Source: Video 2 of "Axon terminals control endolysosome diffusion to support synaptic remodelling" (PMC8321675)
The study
The authors track acidic organelles (endolysosomes) in olfactory sensory neurons of living Xenopus tropicalis tadpoles, in axons of the olfactory nerve and in axon terminals in the olfactory bulb.

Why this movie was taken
It is an experimental viability control, checking the tadpole's circulation during organelle imaging. Tadpoles (stage 47-50) were anaesthetised with MS-222 and embedded in agarose. Lysotracker deep red, put in the nasal cavities 18-24 h before imaging, labels acidic organelles (red). Grey is transmitted light; the field includes the olfactory nerve and a blood vessel running along it. The line used is zHB9::GFP, but GFP is not shown; no treatment is stated for this animal. Single panel, one confocal plane, 135 × 135 µm. The caption gives 0.9 Hz for 76 s; with 60 frames this is about 1.3 s per frame, so the exact interval is uncertain. No clock or scale bar is printed. Black edges in later frames are probably from drift correction.

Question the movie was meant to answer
What is the state of blood flow in the vessel beside the nerve during imaging, and how do the labelled organelles behave meanwhile?

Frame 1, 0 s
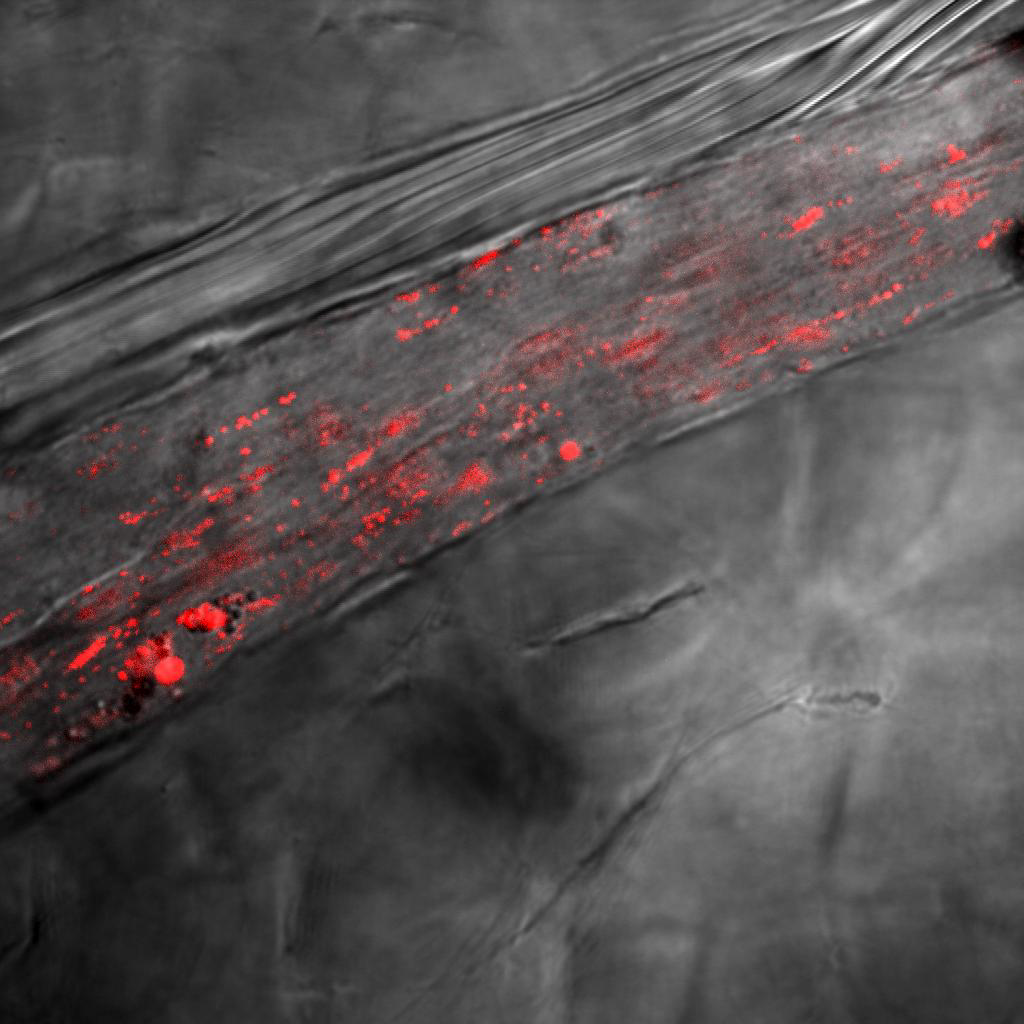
The olfactory nerve carries thin, unmyelinated axons of sensory neurons from the nasal epithelium to the olfactory bulb, and here it is the broad band, about 30 µm wide, filled with Lysotracker signal. Lysotracker is a weak base trapped by protonation, so it reports compartments kept acidic by proton pumps, mainly endolysosomes. In other neurons, dynein carries many of these organelles toward the cell body and kinesins move some outward along microtubules. Both pumping and transport consume ATP, so a healthy preparation needs continued oxygen supply, which is why circulation serves as the viability check.

At this moment many organelles are retaining dye. Small puncta, some in rows parallel to the nerve, fit organelles strung along individual axons, while hazier patches probably lie out of focus. The larger round bodies, some about 5 µm across, look too big for ordinary axonal endolysosomes; those beside dark granules may belong to pigment-containing or phagocytic cells, and a few macrophages are known to populate the olfactory nerve of Xenopus larvae (PMC12320965).

The streaked band flanking the nerve, roughly 16 µm wide, is probably the vessel. Its lengthwise streaks could come from blood cells smeared by fast flow during scanning, or from stationary fibres or wall folds. One frame cannot separate these, nor show whether any organelle is moving; the next frames can.

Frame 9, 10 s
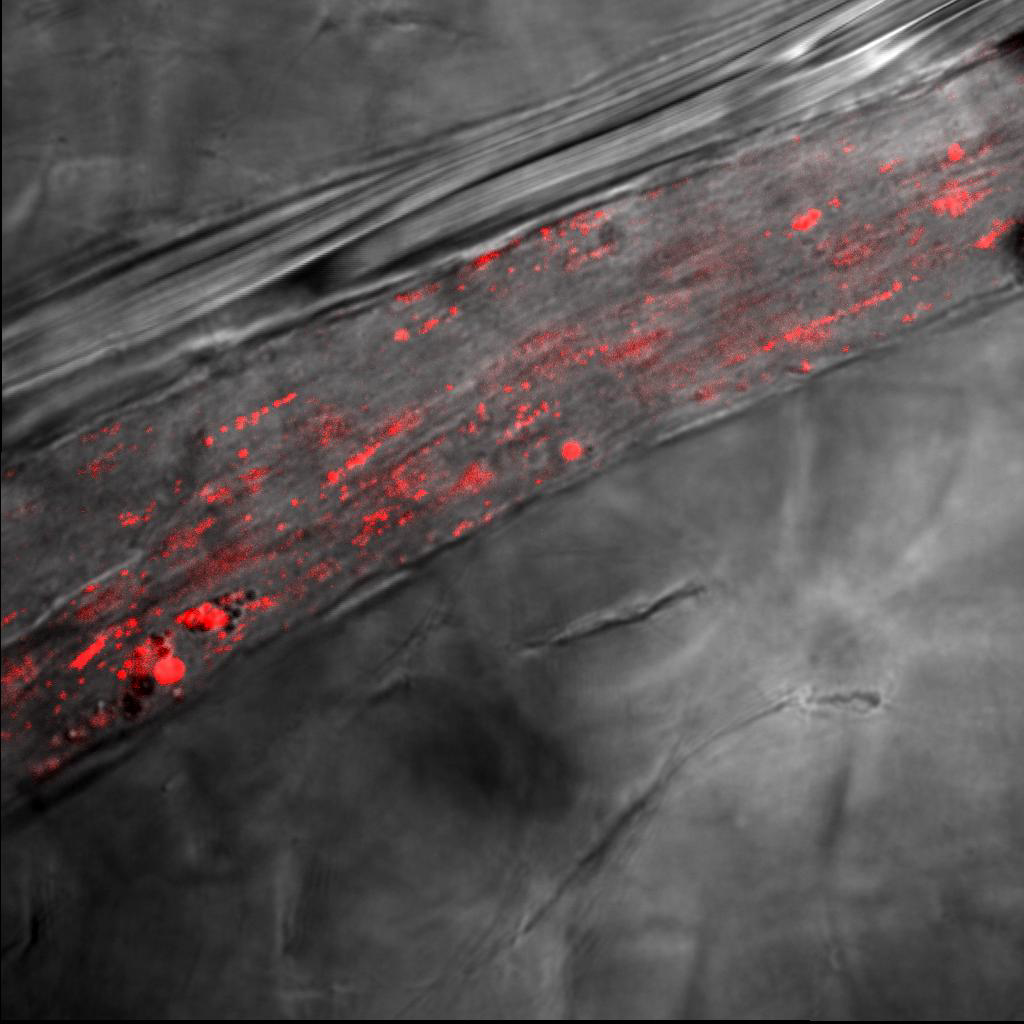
Blood is flowing briskly through the vessel beside the nerve. The streaks inside it take a new arrangement at every sampled moment while its walls hold position, which rules out the earlier alternative of stationary fibres or wall folds. Most likely these are red cells, nucleated and large in amphibians, drawn out into streaks as they pass during the scan. No single cell can be followed from one frame to the next, so the cells probably cross much of the field within about a second, on the order of 100 µm/s or more; direction and heartbeat pulsing cannot be read at this sampling. The heart is therefore probably still driving circulation under anaesthesia.

In the axons, most organelles stay in place and keep their dye. A few small puncta within rows shift or regroup by a micrometre or so along the nerve, consistent with short transport runs, although slight focus changes could mimic this. The large round bodies and neighbouring dark granules do not move, unlike actively transported cargo.

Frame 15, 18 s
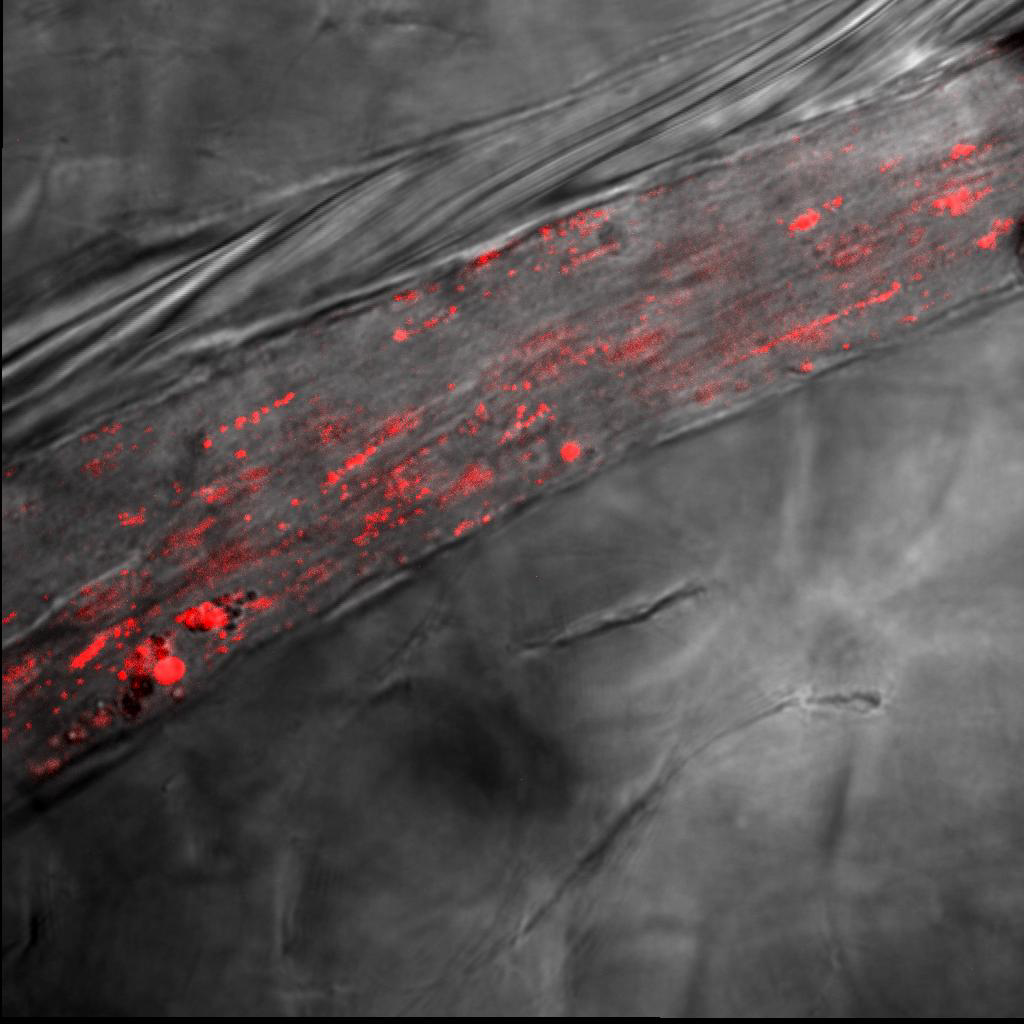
Circulation continues without a pause, and the stream of red cells stays uneven. At every sampled moment the streaks of moving cells re-form between unmoved vessel walls. Bent streaks were already present at 1 and 8 s, but over this interval the streaks also tilt more steeply away from the vessel axis, from about 5° at 10 s to about 12° at 18 s, and from about 15 s several cut obliquely across the lumen. Because the scan passes along the vessel while cells move, such tilts and bends probably record cell speed relative to the scan and its changes within a single scan, as pulsatile pumping could produce. Faster flow mid-lumen than at the walls, or cells tumbling and crowding, could do the same, so heart rate still cannot be read.

Most endolysosomes in the axons keep both dye and position, including the beaded row near the vessel, and are probably paused or tethered. A minority is clearly being carried: between about 12 and 14 s one punctum leaves a small cluster in the middle of the nerve, near the end that holds the pigment granules, and runs more than 3 µm along the nerve at about 1.3 µm/s. That approaches the 1.5 to 2.4 µm/s averages of moving LAMP1 organelles in mouse cortical axons (PMC9718525), so microtubule motors are probably at work here and the axons have energy to spend on them.

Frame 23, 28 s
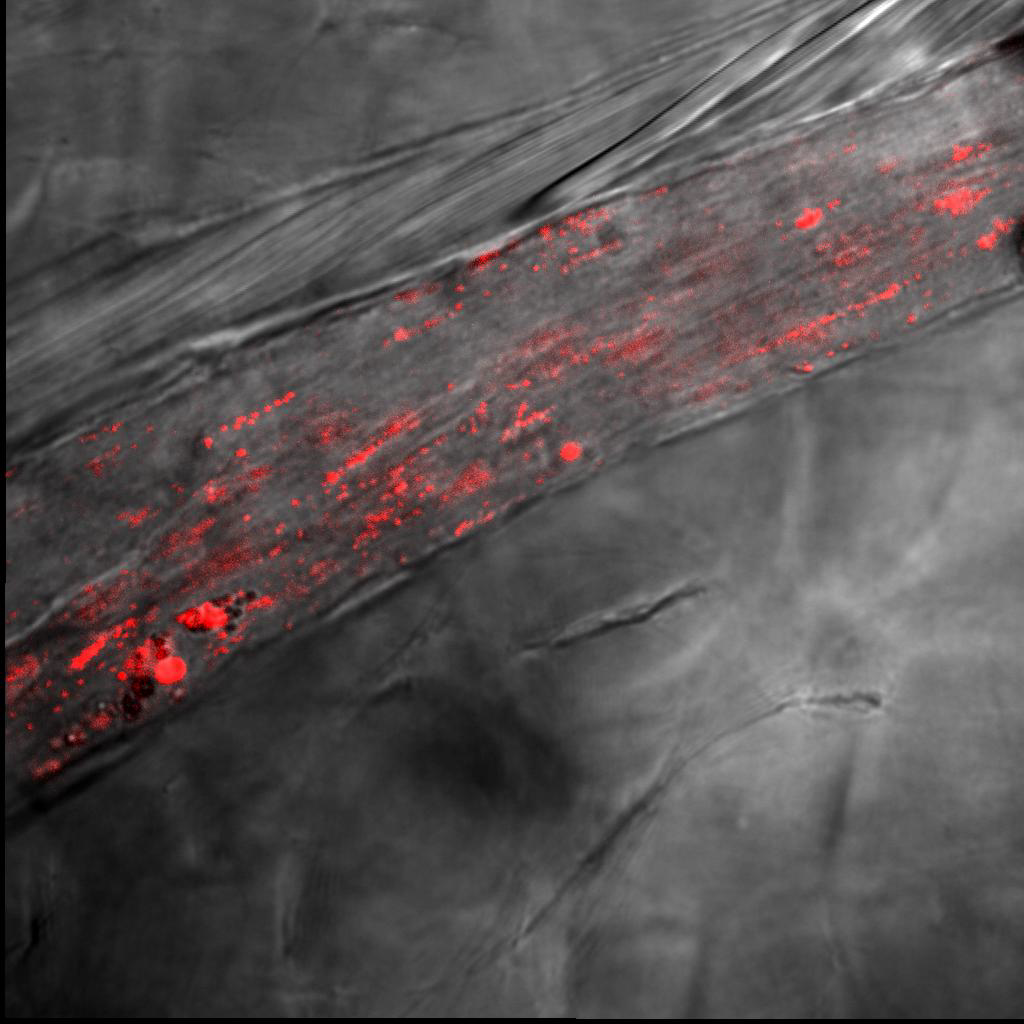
Blood keeps flowing, but red cell traffic or speed varies strongly from one sampled moment to the next. The lumen alternates between coarse, high-contrast streaks, with compact bodies a few micrometres across at 19 and 24 s, and stretches of only fine, faint streaks at 23 s and across much of the vessel at 28 s. The compact shapes probably come from cells that moved slowly as the scan passed, since cells travelling along with a scan are stretched and only slow ones keep their form (PMC6610068). The fine texture could mean faster flow or a plasma-rich gap between groups of cells. A beating heart could produce the speed changes, but the alternation is too coarsely sampled to give a rate. The vessel walls hold their position, so constriction is not an evident cause.

In the nerve, most endolysosomes stay acidic and in place, including the beaded row nearest the vessel. A few move by more than jostling: a faint punctum close to the vessel side travels 3 to 4 µm along the nerve at about 0.35 µm/s, and the one that ran out earlier creeps back by a micrometre or two toward its cluster. Organelles in different axons therefore move in both directions while flow fluctuates, with no evident link between the two.

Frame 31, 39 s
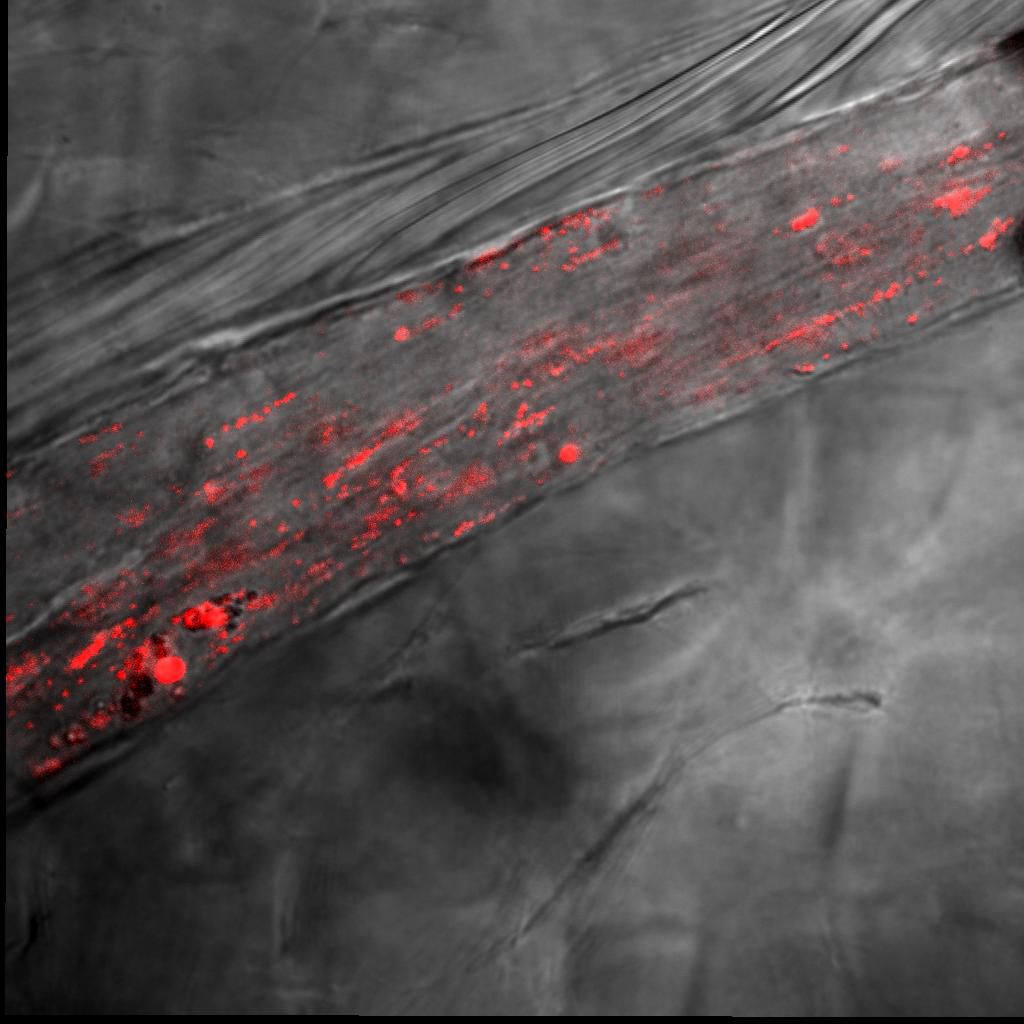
Red cell speed or spacing changes within a single scan, because streaks change character along the vessel. At 32 s a hooked streak sits at the end of the vessel away from the pigment granules, beside smoother streaks elsewhere, and at 39 s coarse, curved streaks there give way to fine ones farther along. Compact shapes return at 30 and 37 s, with dense, sharp streaks between them at 33 s. Different stretches of the vessel are scanned at slightly different times, so a slow phase of each heartbeat could land at different places in successive scans; gaps between groups of cells could produce the same variety, and the sampling gives no heart rate. The walls stay put and no sampled moment shows a standstill.

In the axons, the beaded row of endolysosomes keeps its spacing and dye. Elsewhere, a bright punctum at the far border of the nerve glides about 2.5 µm in one direction, while a punctum in the mid-nerve cluster that had drawn away from its neighbour moves back toward it by about 2 µm. Neighbouring organelles hold still meanwhile, so these are probably motor-driven runs in single axons and not a focus change. Organelle acidity shows no evident loss while perfusion continues.

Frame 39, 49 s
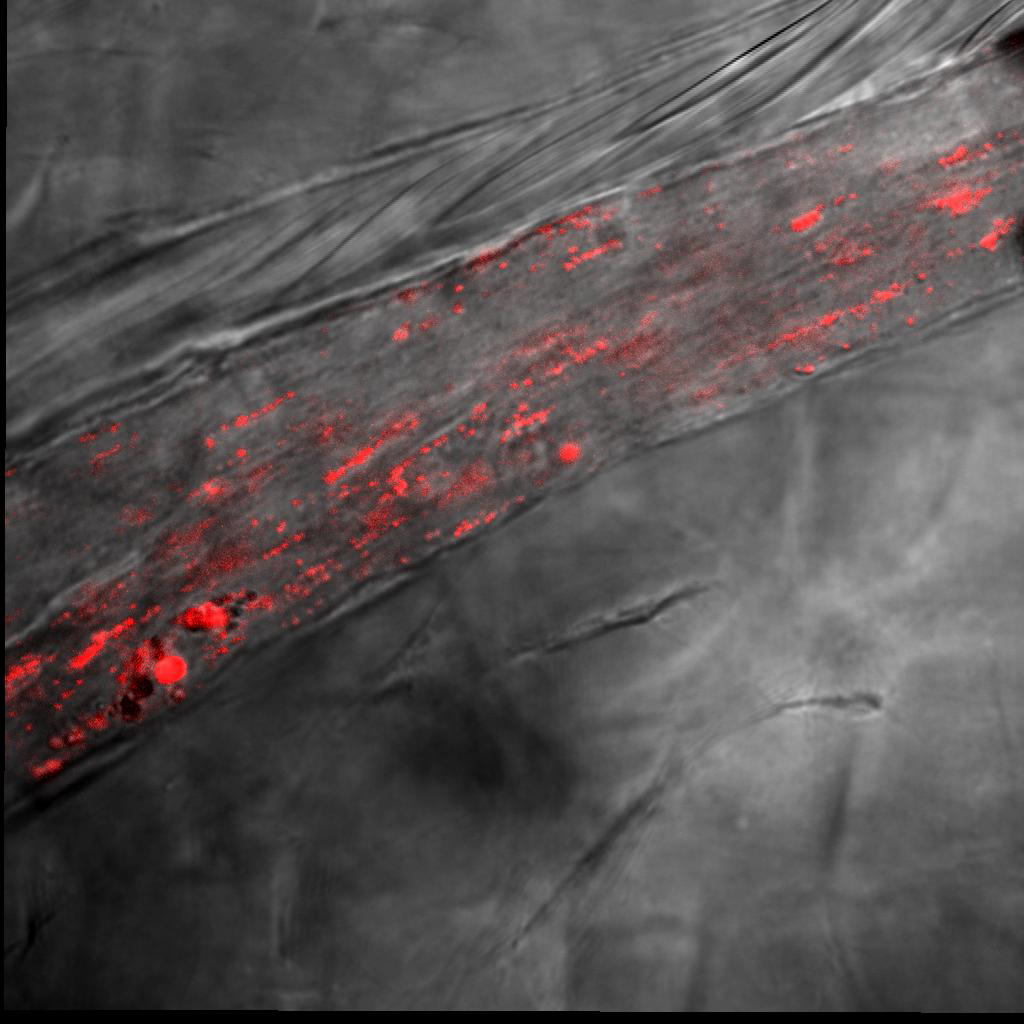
Blood flow continues, with red cells again passing in a different pattern at each moment. They appear as fine streaks at 39 and 40 s, as a sharp, compact form at one end of the lumen at 43 s and as a rounded body farther along at 44 s, then as oblique streaks at 45 s. Curved streaks return at 48 s, still farther along, and have mostly faded to fine texture by 49 s. This need not be one cell travelling, since cells cross the field between scans. Brief slow phases of a heartbeat could catch different stretches of the vessel, but uneven groups of cells separated by plasma would look alike, and the order of patterns shows no dependable rhythm.

In the nerve, most endolysosomes hold their dye and position, yet a few keep travelling. A faint punctum on the vessel side of the nerve runs about 4 µm along it at roughly 0.35 µm/s, and the bright punctum at the far border reverses and moves back about 2 µm within some six seconds. A reversal by one organelle beside stationary neighbours is typical of cargo pulled by opposing motors, and it shows no evident link to the flow pattern, so local motor activity or tethering probably governs movement on this timescale.

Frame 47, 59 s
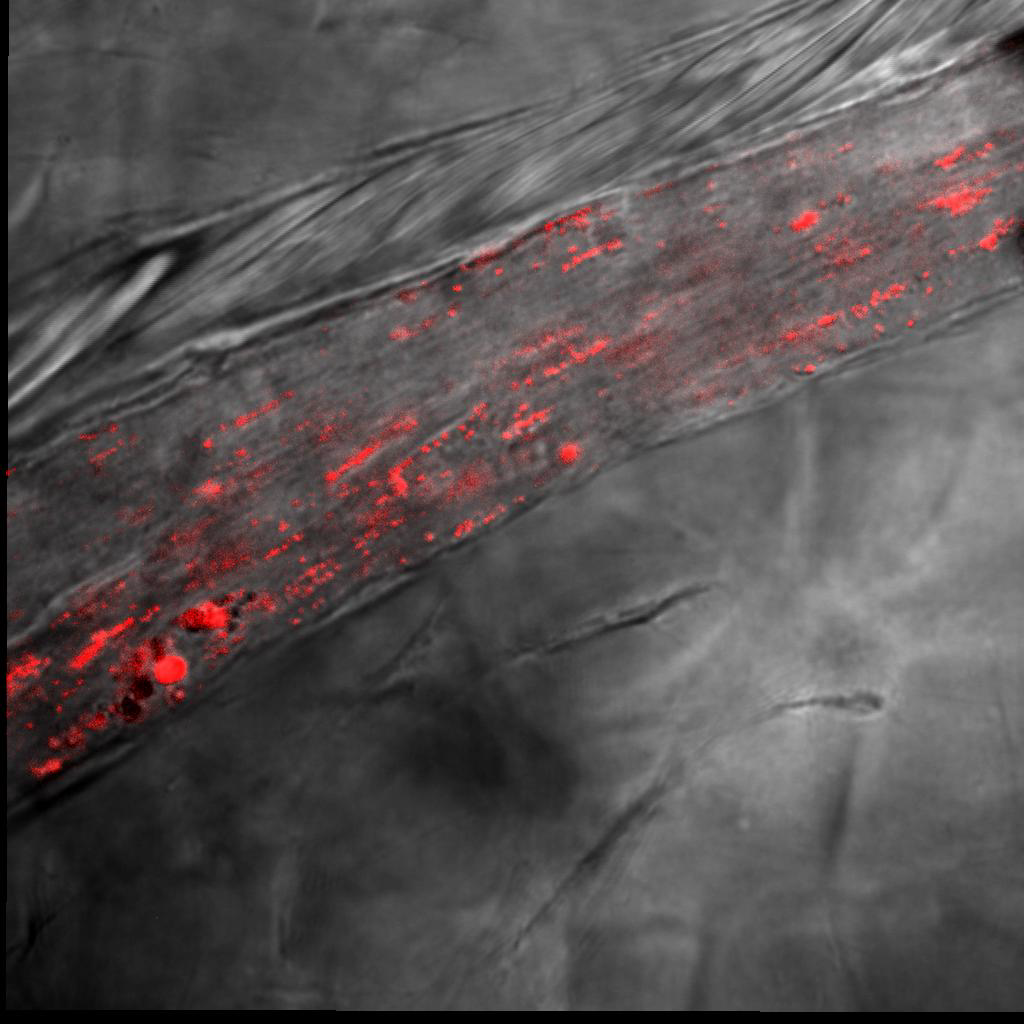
The heart is probably still driving the blood, but red cells now seem to move more slowly than at the start. Their streaks lean about 16° away from the vessel axis in most scans of this interval, against about 7° in the first ten seconds. Cells moving in the same sense as the scan's advance are drawn out along the vessel, more so the closer they match it, so steeper and shorter forms fit slower cells. The moving stream is as wide as before, which makes a shift of the focal plane toward the vessel's edge a less likely cause. Red cells appear as a broad, rounded form at one end of the vessel at 50 s, as coarse curved streaks at 53 s and as compact bodies farther along at 54 s; by 59 s a thick streak is back at the first end, with fine texture elsewhere. Heartbeat pulsing and passing groups of cells could both contribute to this variety. At 54 s the compact bodies hug the nerve-side wall beside longer streaks, perhaps because cells near the wall move more slowly.

In the axons, most endolysosomes keep their dye and position, and the large bodies stay nearly fixed. A faint punctum in the middle of the nerve travels about 3 µm along it, and in the row along the border away from the vessel puncta separate and regroup by a micrometre or two, so a few axons are probably running short transport.

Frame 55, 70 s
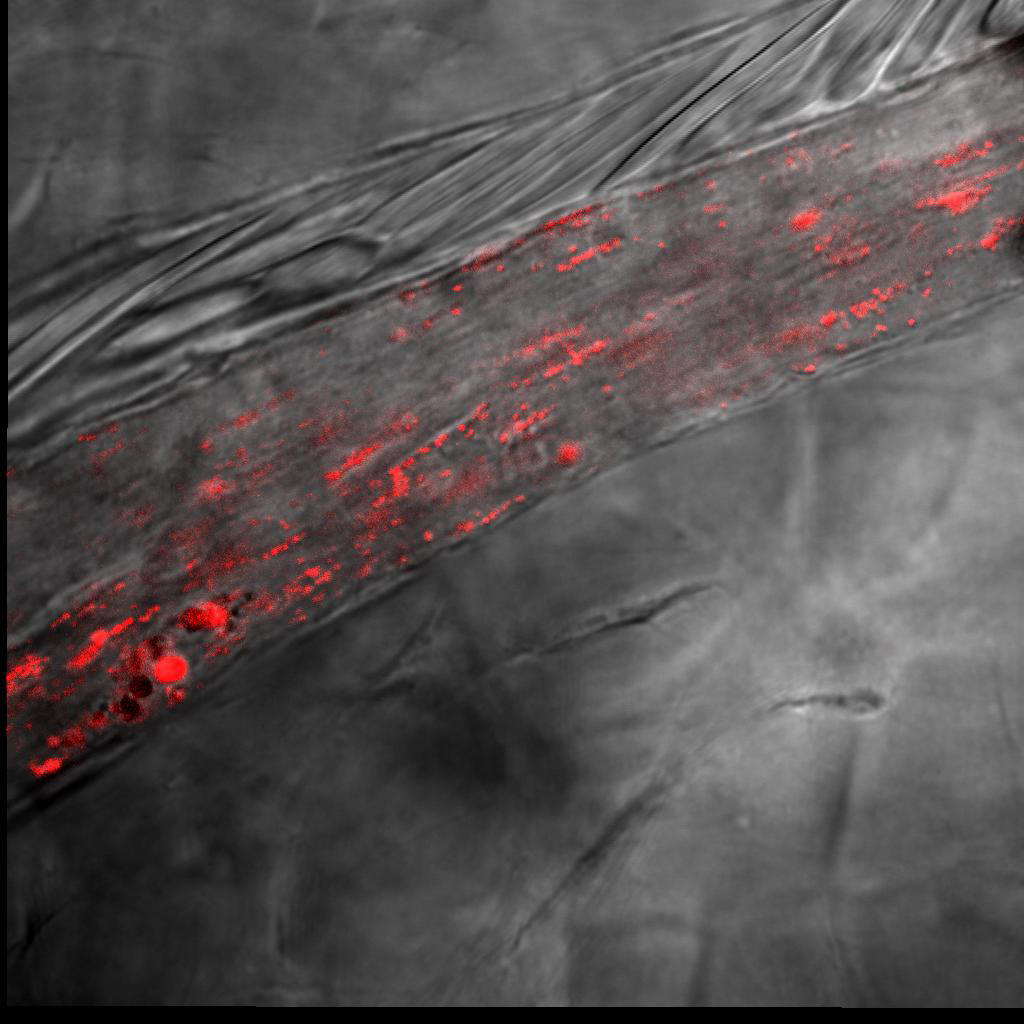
Blood is still flowing, and this interval gives the clearest view yet of single red cells. At 63 s several oval bodies, probably individual cells, lie in a row mid-vessel, with drawn-out streaks on either side within the same scan. If the scan sweeps along the vessel, cells there had slowed and others sped past within a fraction of a second, as between heartbeats, although slower cells in one stretch of a crowded lumen would look similar. Oblique and curved streaks return at 66 and 68 s. At 70 s elongated bodies lie along the nerve-side wall while streaks fill the rest of the lumen, strengthening the idea that cells slow near the wall.

Most axonal endolysosomes remain acidic and in place, but transport is plainest here. On the vessel side of the nerve one punctum moves about 5 µm toward one end at roughly 0.5 µm/s while another passes it going the opposite way, and the faint punctum in mid-nerve covers a further 5 µm. Two-way traffic of this kind is expected of endolysosomes carried by dynein and kinesins; which way leads to the nose is not shown. A short row on the vessel side fades, which slight focus drift explains better than failing acidification, since neighbouring organelles keep their dye.

